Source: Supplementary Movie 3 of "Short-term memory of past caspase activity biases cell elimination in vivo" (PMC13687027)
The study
The authors use live imaging and optogenetics in the pupal notum of Drosophila, a single-layer epithelium on the back of the thorax, to study how caspase activity relates to whether a cell dies. Dying cells are extruded from the epithelium towards the basal side.

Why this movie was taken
To map cell deaths after a mild, global activation of caspases. Both pupae (about 20 h after pupal formation) express UAS-optoDronc::GFP, a blue-light-activated initiator caspase (Caspase-9 homologue), under pnr-Gal4, which covers a large band including most of the notum. Left panel: after a short blue light exposure. Right panel: same genotype, no blue light. Greyscale is E-cad::mKate, marking cell outlines at the apical junctions; optoDronc itself is not shown. Red dots are added by the authors to mark dying cells. Local z-projections; anterior left, posterior right. The printed clock runs from 2 to 90 min, about 2 min per frame. Scale bars 50 µm.

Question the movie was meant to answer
How do the number, position and timing of cell deaths compare between the two nota?

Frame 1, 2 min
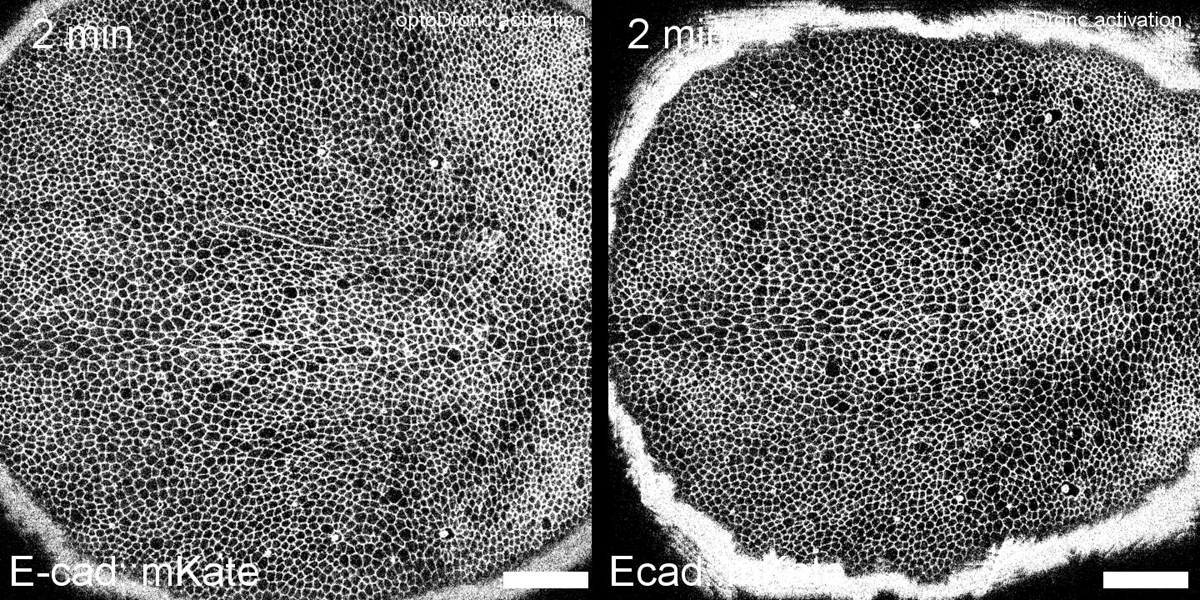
The pupal notum is a single epithelial sheet whose cells are held together by E-cadherin belts at their apical junctions, and E-cad::mKate shows each belt as a closed outline. In this tissue, known from other work, some cells activate caspases, constrict their apical side over roughly 30 min and leave basally while neighbours close the gap, so the barrier stays sealed; such deaths concentrate near the midline and posteriorly (PMC9233712). Not every cell that activates caspases dies. Blue light should cluster optoDronc, promoting its activation and, downstream, that of effector caspases. A mild, broad dose across the pnr domain therefore asks whether all cells are equally likely to die, or whether position and local state bias the outcome.

At 2 min both sheets are continuous, with no gaps and no marked deaths. Extrusion is probably already under way in places, because a few midline cells of the exposed notum have very small apices, or are reduced to a point crowded with E-cadherin. The cells also differ by region: anterior midline cells are larger and stretched along the body axis, while many lateral and posterior cells are small and compact. Scattered large, rounded cells are probably dividing, and the paired bright spots set in dark cells posteriorly are probably developing bristle organs. The two nota start broadly alike, although the fields are not identically framed.

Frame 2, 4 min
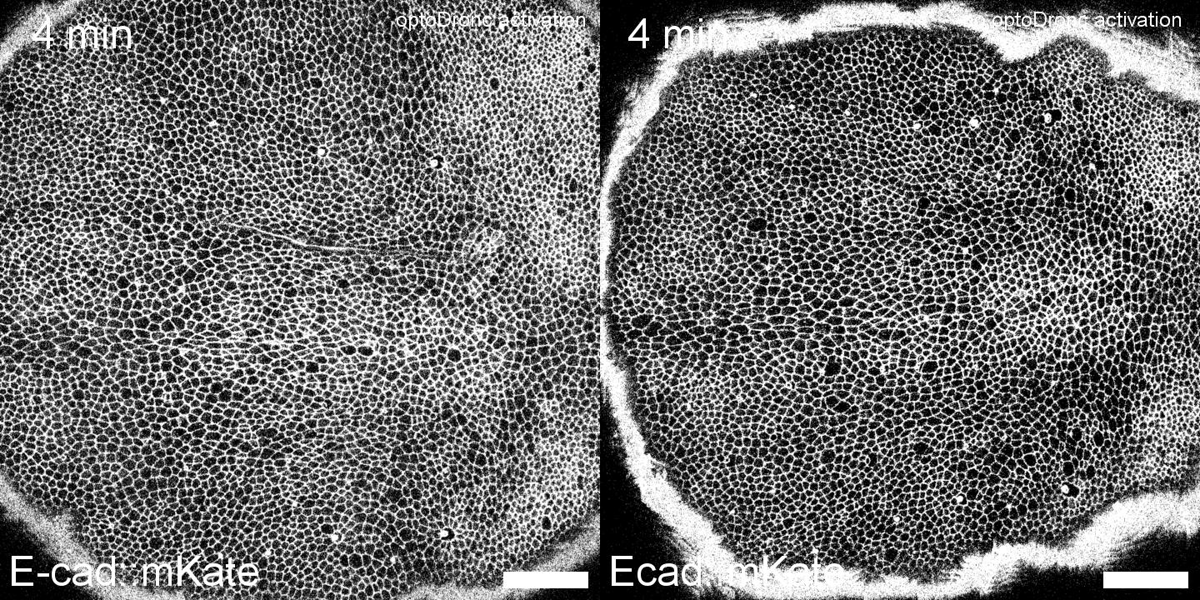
Both nota hold a few cells that are already constricting, although none is marked as dying yet. In the exposed sheet some midline cells are already pinched to a point crowded with E-cadherin, and another has an apex about half the typical size. In the unexposed sheet, a cell near the posterior midline narrows slightly between 2 and 4 min. Elsewhere the E-cadherin network stays closed and nearly every cell keeps its neighbours. The different strip of tissue along the anterior border of the unexposed notum comes from a change in framing, because the cells inside it hold their positions.

The absence of marks therefore says little about optoDronc. Clustering the initiator caspase is probably fast, but effector caspases must then be cleaved and overcome their inhibitors before a cell remodels its cortex. In the notum midline, known from other work, one extrusion lasts about 30 min (PMC9233712). Cells this advanced probably began constricting before the recording, so they could be spontaneous deaths or the earliest responders to the light given beforehand.

A large rounded cell beside the anterior midline of the unexposed notum becomes slightly more oval. It may be a mitotic cell elongating, but no furrow is visible yet.

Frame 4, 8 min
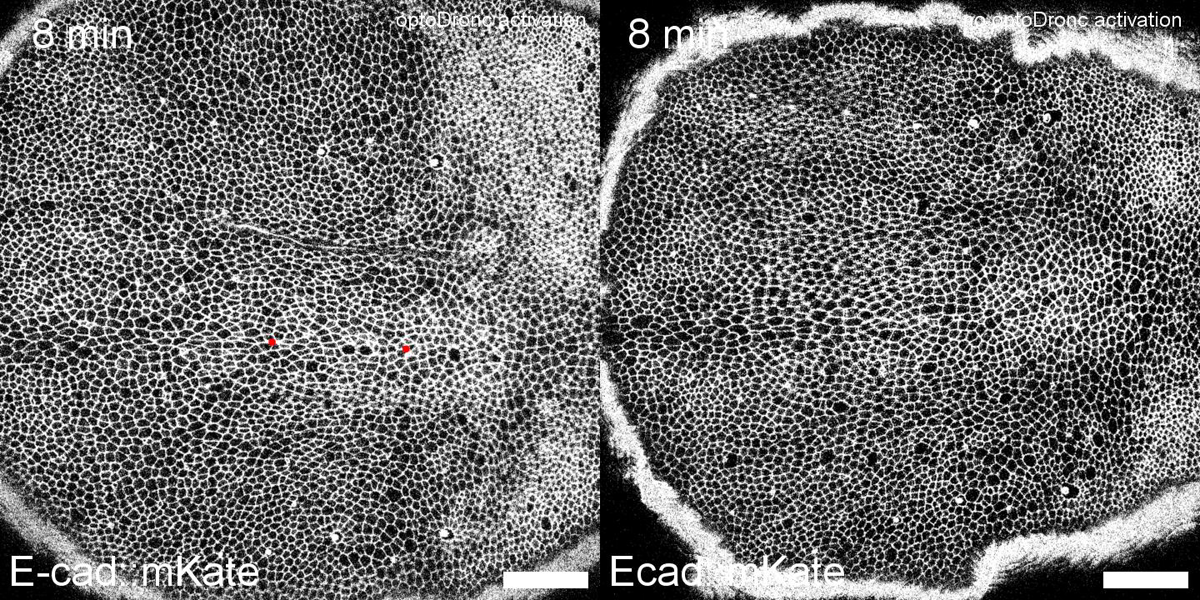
The light-exposed notum now has its first two marked deaths, while the unexposed one still has none. Both dying cells lie close to the midline, separated by many cells, and the E-cadherin network around them stays closed, so these are isolated losses in a sealed sheet.

Their position fits the midline's known tendency to lose cells. At the more anterior site the E-cadherin outline was already drawn into a bright point at 2-6 min, so the mark reports the end of an extrusion rather than its start. With about 30 min per extrusion in this tissue (PMC9233712), this cell probably began constricting before the recording. It may have died spontaneously, or have stood so close to threshold that the preceding light tipped it quickly. Two events cannot separate these possibilities.

Death is also under way without light: in the unexposed sheet, a cell near the posterior midline has lost nearly half of its apical area since 2 min, though it carries no mark. The altered cell patterns in the central and anterolateral regions of that sheet are most likely movement of the pupa during the scan, since such a broad change is too abrupt for remodelling. This also prevents following the possible mitotic cell there, so its division remains unconfirmed.

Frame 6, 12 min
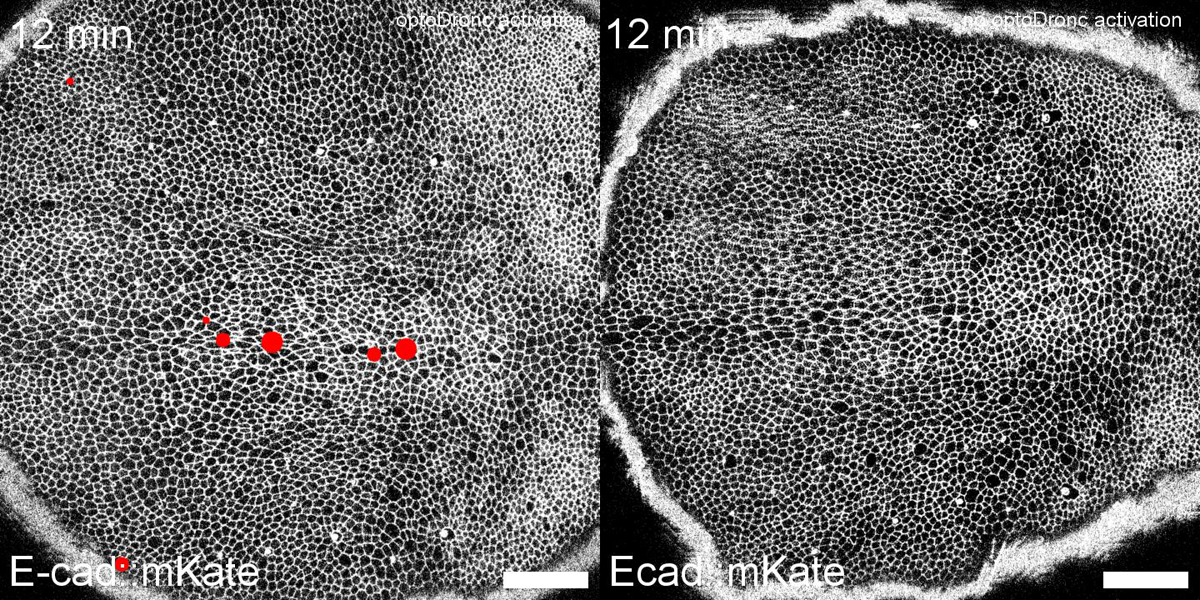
The light-exposed notum is now losing cells faster: the marked deaths rise from two to five by 10 min and seven by 12 min, while the unexposed sheet still has none. The contrast suggests that light contributes, but it rests on one pupa per condition. At least one of these midline cells already had an apex about half the typical size at 2 min and shrank to about a quarter by 10 min. Such cells were therefore constricting when the recording began, and any effect of light on them must have started earlier. The unexposed sheet also has a midline cell whose apex has closed without yet being marked.

Five of the seven dying cells lie in a narrow band along the midline, and the other two are far lateral. optoDronc is expressed across a broad domain, so this bias suggests that midline cells reach execution sooner, probably because of local survival signalling, basal caspase activity or mechanical state. Uneven expression cannot be excluded, and the death closest to the lateral margin may lie outside the pnr domain.

New midline deaths arise several cells from earlier ones, and the junctional network stays closed around them, so losses remain scattered. Marker size follows the annotation schedule, not cell swelling.

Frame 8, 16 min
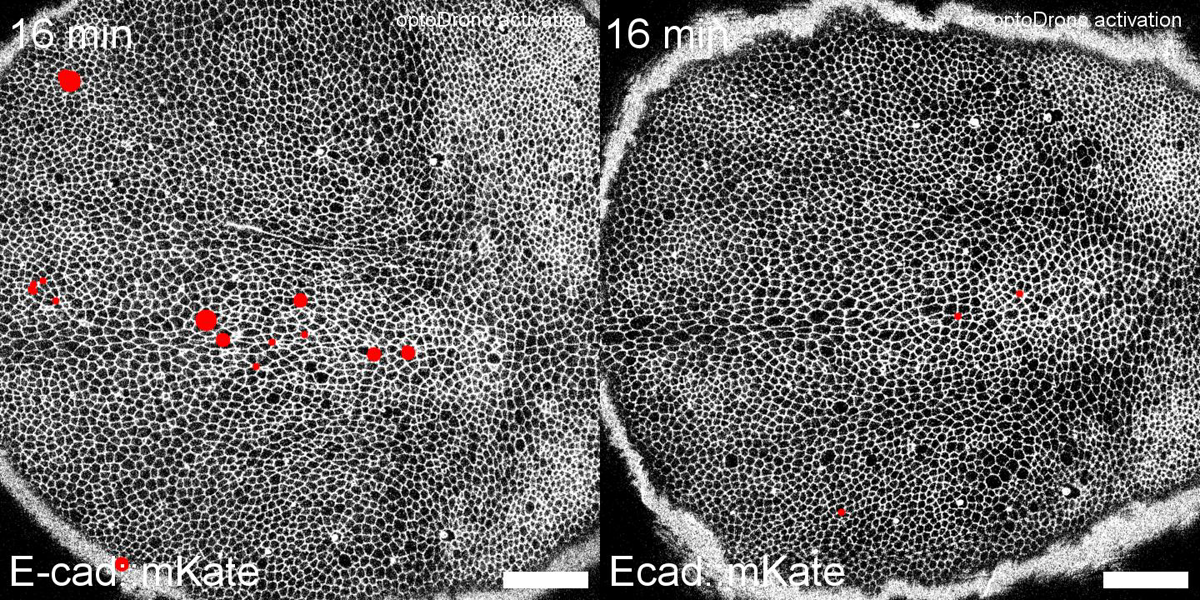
The light-exposed notum keeps losing cells at a rising rate: about ten more deaths are marked between 12 and 16 min, bringing the total to about 17, and most of the additions appear together at 16 min. Four or five form a tight group in the anterior, slightly to one side of the midline, and most of the others extend the midline losses. The sheet still shows no gaps, so neighbours appear to be keeping the barrier closed. In this tissue, known from other work, a dying cell induces ERK pulses that transiently protect its neighbours. The anterior cells may have committed almost together, before such protection could act.

The unexposed notum now has its first three deaths, two near the posterior midline and one lateral. One of the posterior cells was shrinking from the start and its apex had closed by about 10 min, so these marks trail extrusions already in progress. The midline therefore seems prone to losing cells without light, and optoDronc probably amplifies this existing bias. Low light-independent activity remains possible. The unexposed sheet's distorted anterolateral outlines recovered by 14 min, supporting movement rather than remodelling.

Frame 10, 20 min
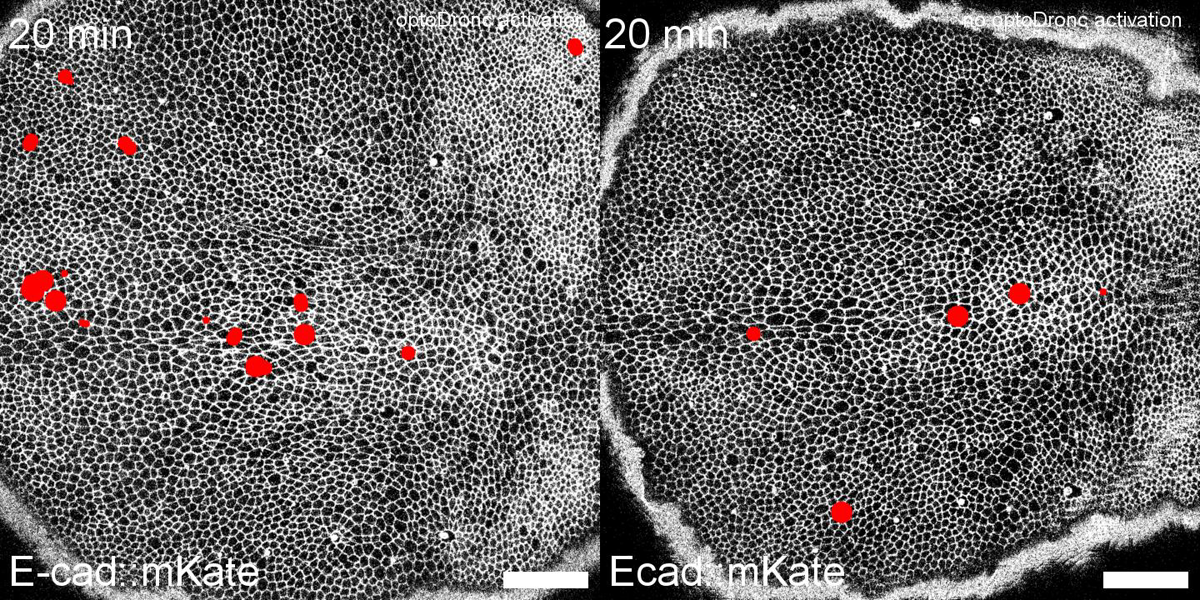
Cells in the light-exposed notum die at the highest rate so far, and the losses spread across the tissue. About 13 new deaths appear by 20 min, many as touching pairs: two pairs anterolaterally, one far posterolaterally and others along the midline. More cells beyond the midline are probably now reaching their execution threshold. At one anterolateral pair, small neighbouring apices shrank together over the preceding minutes, so paired marks there report adjacent cells dying together. The posterolateral cells could lie outside the pnr domain and have died spontaneously. Because old marks vanish, the visible number is no longer a running total.

Within the central midline cluster, one cell is marked beside another marked just 2 min earlier, and three more join close to the anterior group. Such short intervals fit neighbours that were already committed before any ERK-mediated protection could act, although ERK is not imaged. The junctional network stays closed around these clusters, so sealing still appears to hold.

The unexposed notum gains only two deaths, both near the midline, making five in all. This strengthens the idea that light increases the number of deaths on top of an existing midline bias.

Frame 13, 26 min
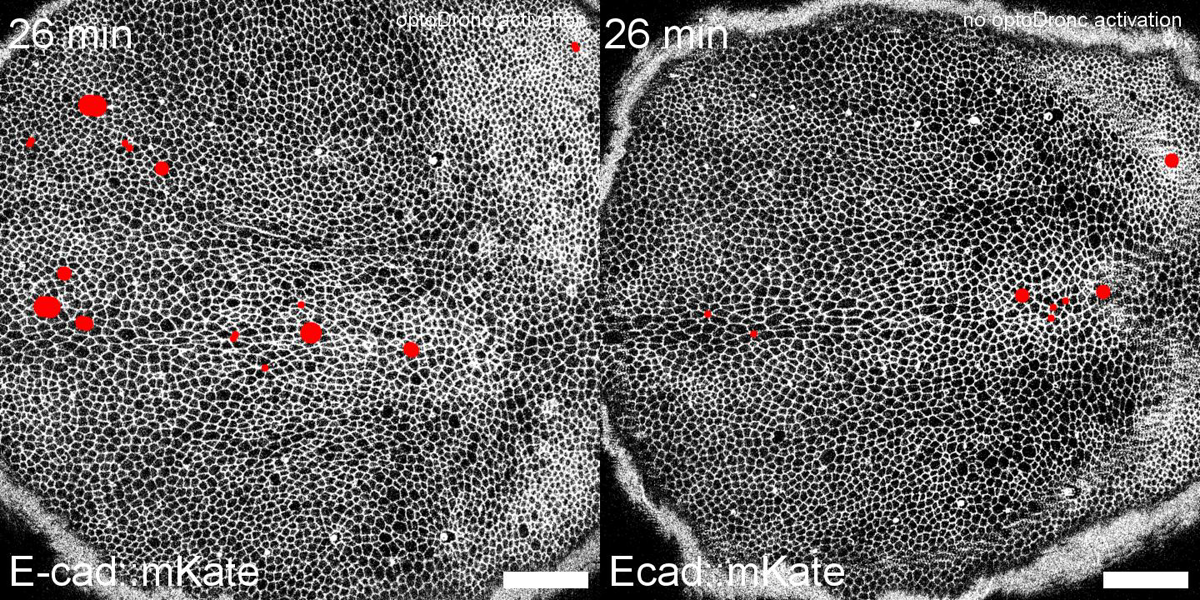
Cells in the unexposed notum are now dying more often, while deaths in the light-exposed notum slow from their recent burst. From 20 to 26 min I count about eight new deaths in the exposed sheet and six in the unexposed, although touching markers make this approximate. The exposed notum's clear excess, about 38 against 11 so far, therefore comes mostly from its earlier burst, as if light pushed the cells closest to threshold into execution first.

In the unexposed sheet, three neighbouring posterior midline cells are marked together at 26 min, and another is marked beside a cell that died minutes earlier. Near-simultaneous clustering therefore does not require light. Shared local conditions, such as weak survival signalling or high basal caspase activity, probably bring neighbours to commitment together, before any ERK protection acts; light-independent optoDronc activity remains possible.

In the exposed notum, new deaths extend the anterolateral group, where an adjacent pair dies together, and adjoin earlier midline losses. Both E-cadherin networks remain closed, so neighbours still appear to maintain sealing despite repeated local losses.

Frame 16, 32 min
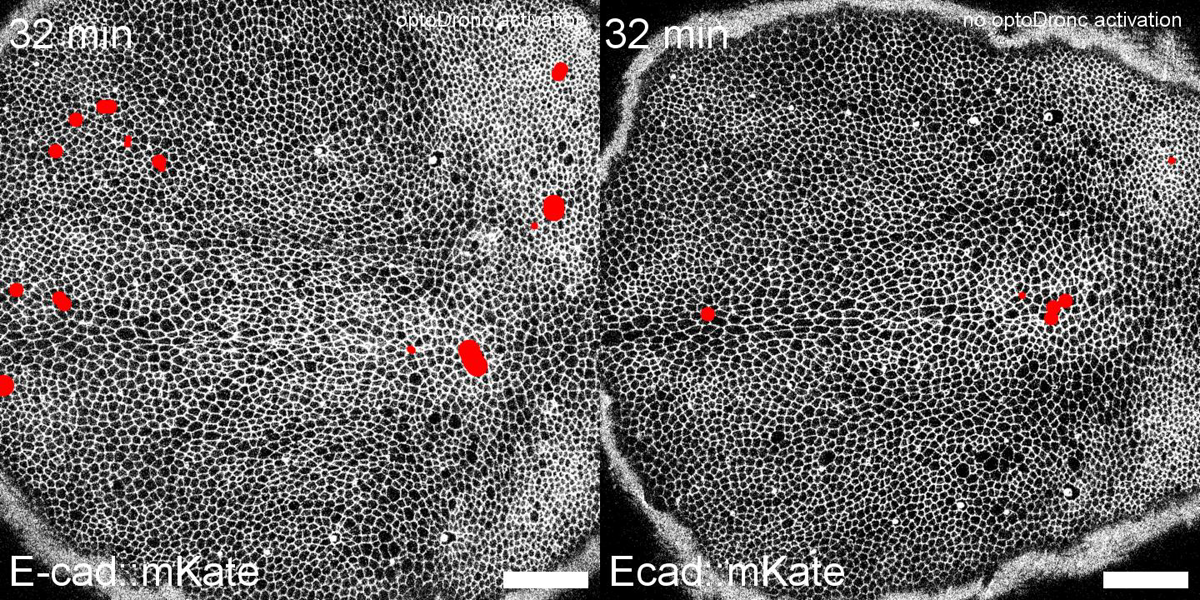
Cells in the light-exposed notum enter a second wave of death: I count about 20 newly marked cells between 26 and 32 min, half of them at 30 min, against none in the unexposed sheet. This revises my view that the excess came mostly from the early burst. A mild optoDronc dose probably leaves cells needing different times to overcome caspase inhibition, so executions arrive in batches.

The location also shifts. The central midline, where many cells died earlier, gains no new deaths. Cells instead die anteriorly, both near the midline and anterolaterally, and posteriorly. At the posterior midline, four neighbouring cells in a diagonal file are marked together at 28 min; their apices shrank in parallel over about the preceding 10 min. The central pause could reflect depletion of the most sensitive cells or ERK-mediated protection of survivors, which this movie cannot separate.

Anterolaterally, an adjacent pair dies immediately beside the pair marked at 22 min, extending it into a row whose small cells had been shrinking together. Any protection there is incomplete or came too late. The E-cadherin network still shows no gaps. The unexposed sheet's earlier cluster merely ages, suggesting a brief local episode.

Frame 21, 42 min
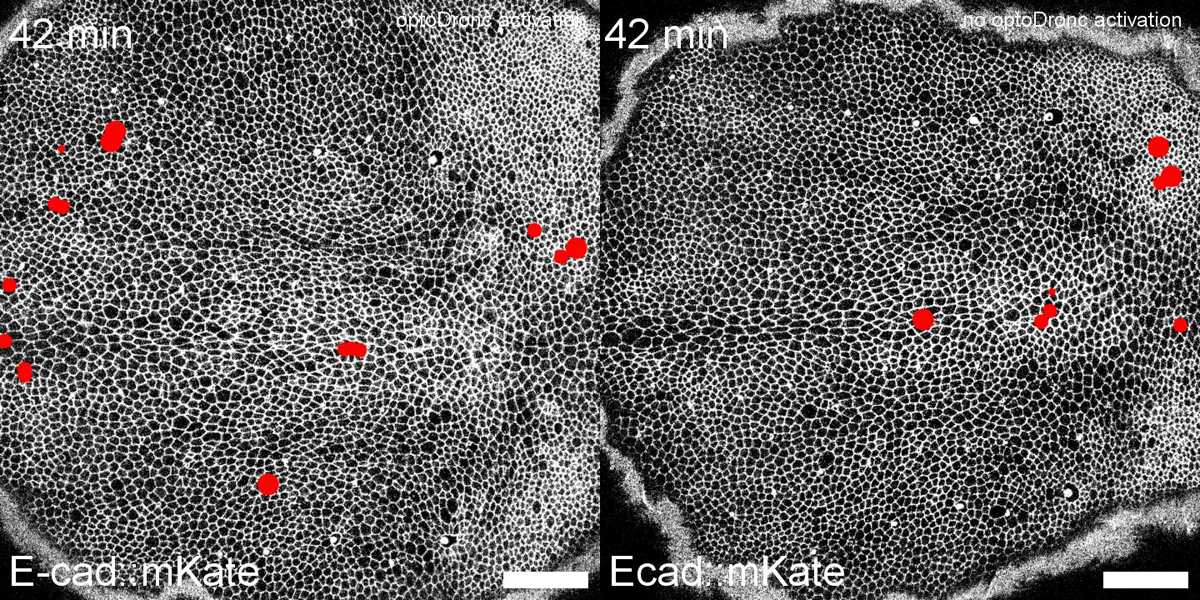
Cells keep dying across the light-exposed notum, but the unexposed sheet has restarted after its pause. I count about 17 new deaths in the exposed notum against about nine in the unexposed one, all from 36 min onward, so spontaneous death also comes in bouts and light's excess is smaller here than in the last wave.

In the exposed sheet, three central midline cells in a row die together, so the pause there was temporary and sensitive cells were not exhausted. Other losses form anterior, anterolateral and posterior groups, several beside cells that died minutes before; one isolated lateral cell also dies.

The unexposed posterior midline corrects my reading of a brief local episode: three more cells die almost exactly where the earlier trio did, about 15 min later. That neighbourhood probably stays close to threshold, and any ERK protection there was incomplete or came after these cells had committed. Several posterior cells also die near the edge of the sheet. Neither E-cadherin network opens, so repeated local losses still appear to be sealed.

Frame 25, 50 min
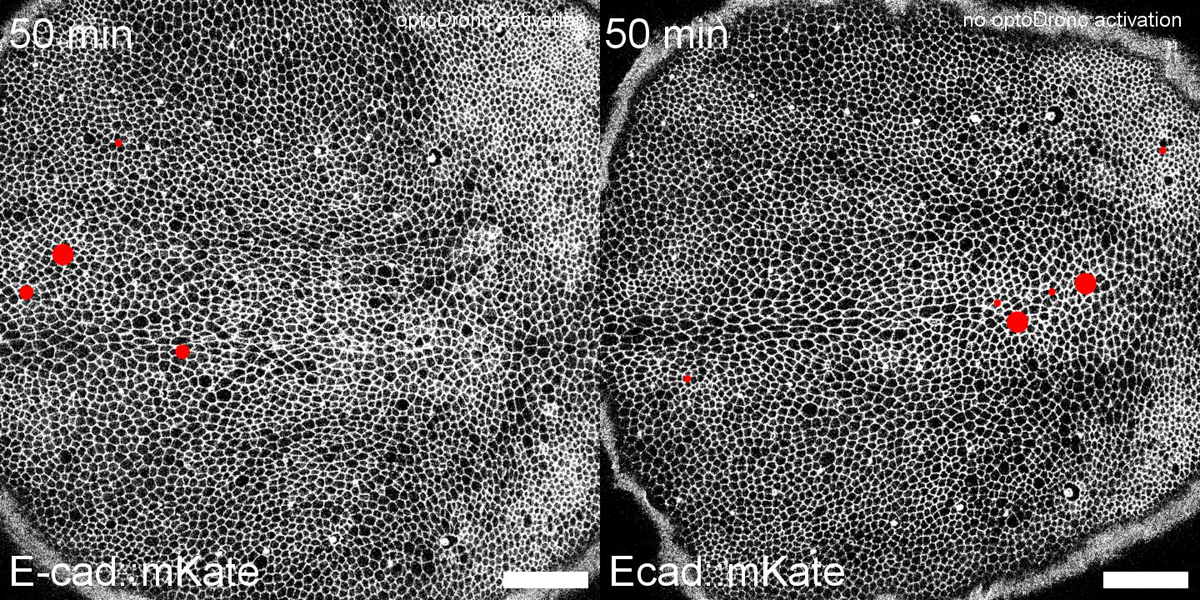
Cells in the light-exposed notum enter a lull: I count only four new deaths from 42 to 50 min, against four in the unexposed sheet, so the light-driven excess briefly disappears. This may mean that the light pulse is losing its effect, as optoDronc clusters disassemble and inhibitors restrain or clear active caspases. Deaths have come in bouts in both sheets, however, so one quiet interval cannot show that the response has ended.

The exposed sheet's losses are all anterior: one on the midline, two to one side of it and one beside the earlier anterolateral group. In the unexposed posterior midline, three more cells die, each roughly two to four cell diameters from a recent death. This spacing would fit transient ERK protection of immediate neighbours, but a few events could be spaced this way by chance.

Where markers have faded, at the exposed central midline trio and part of the unexposed trio, E-cadherin outlines are continuous, supporting successful closure.

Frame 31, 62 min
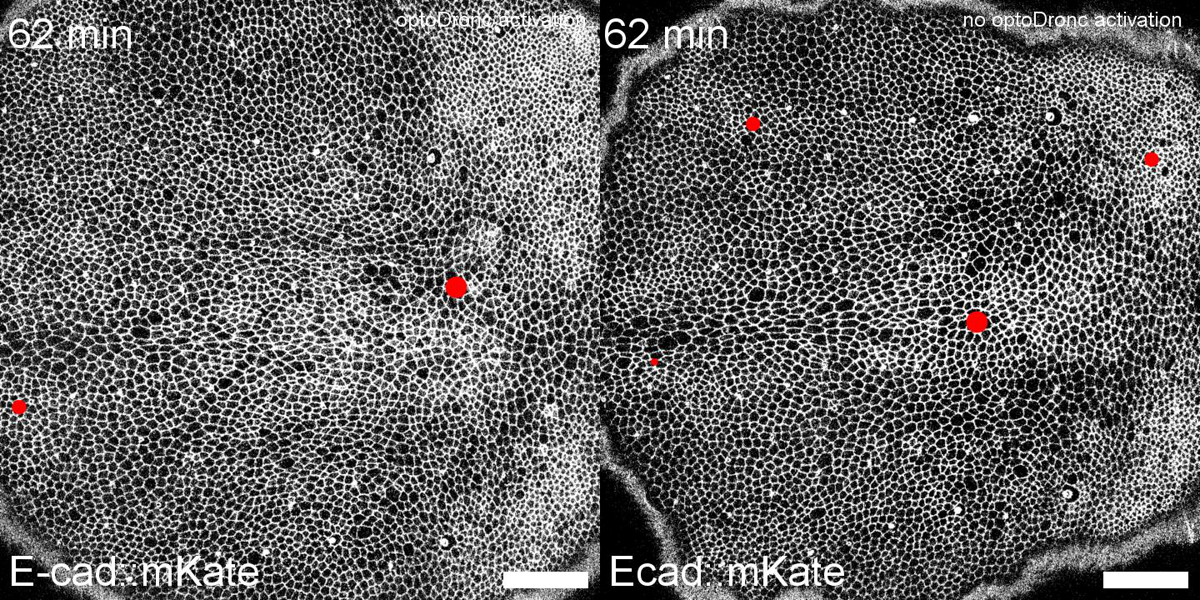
Cells in the light-exposed notum remain in the lull: I count three new deaths from 50 to 62 min against four in the unexposed sheet. With two successive intervals now near the spontaneous level, it is more likely that the light's effect is fading. Probably optoDronc has largely declustered, and most cells pushed past threshold have died while others restrained their caspases. ERK-mediated protection around the many earlier deaths could also contribute, and another bout remains possible.

The exposed losses are isolated: one posterolateral, one anterior and one posterior, the last two off the midline. The midline itself loses none, although it dominated the early response.

In the unexposed posterior midline, a cell is marked at 58 min about two cell diameters from one marked at 50 min, so this region remains death-prone without light. The other deaths there are anterolateral, posterolateral and anterior near the midline. As markers fade, continuous E-cadherin outlines appear beneath them; the brief posterior blur at 60 min recovers, arguing against junction loss.

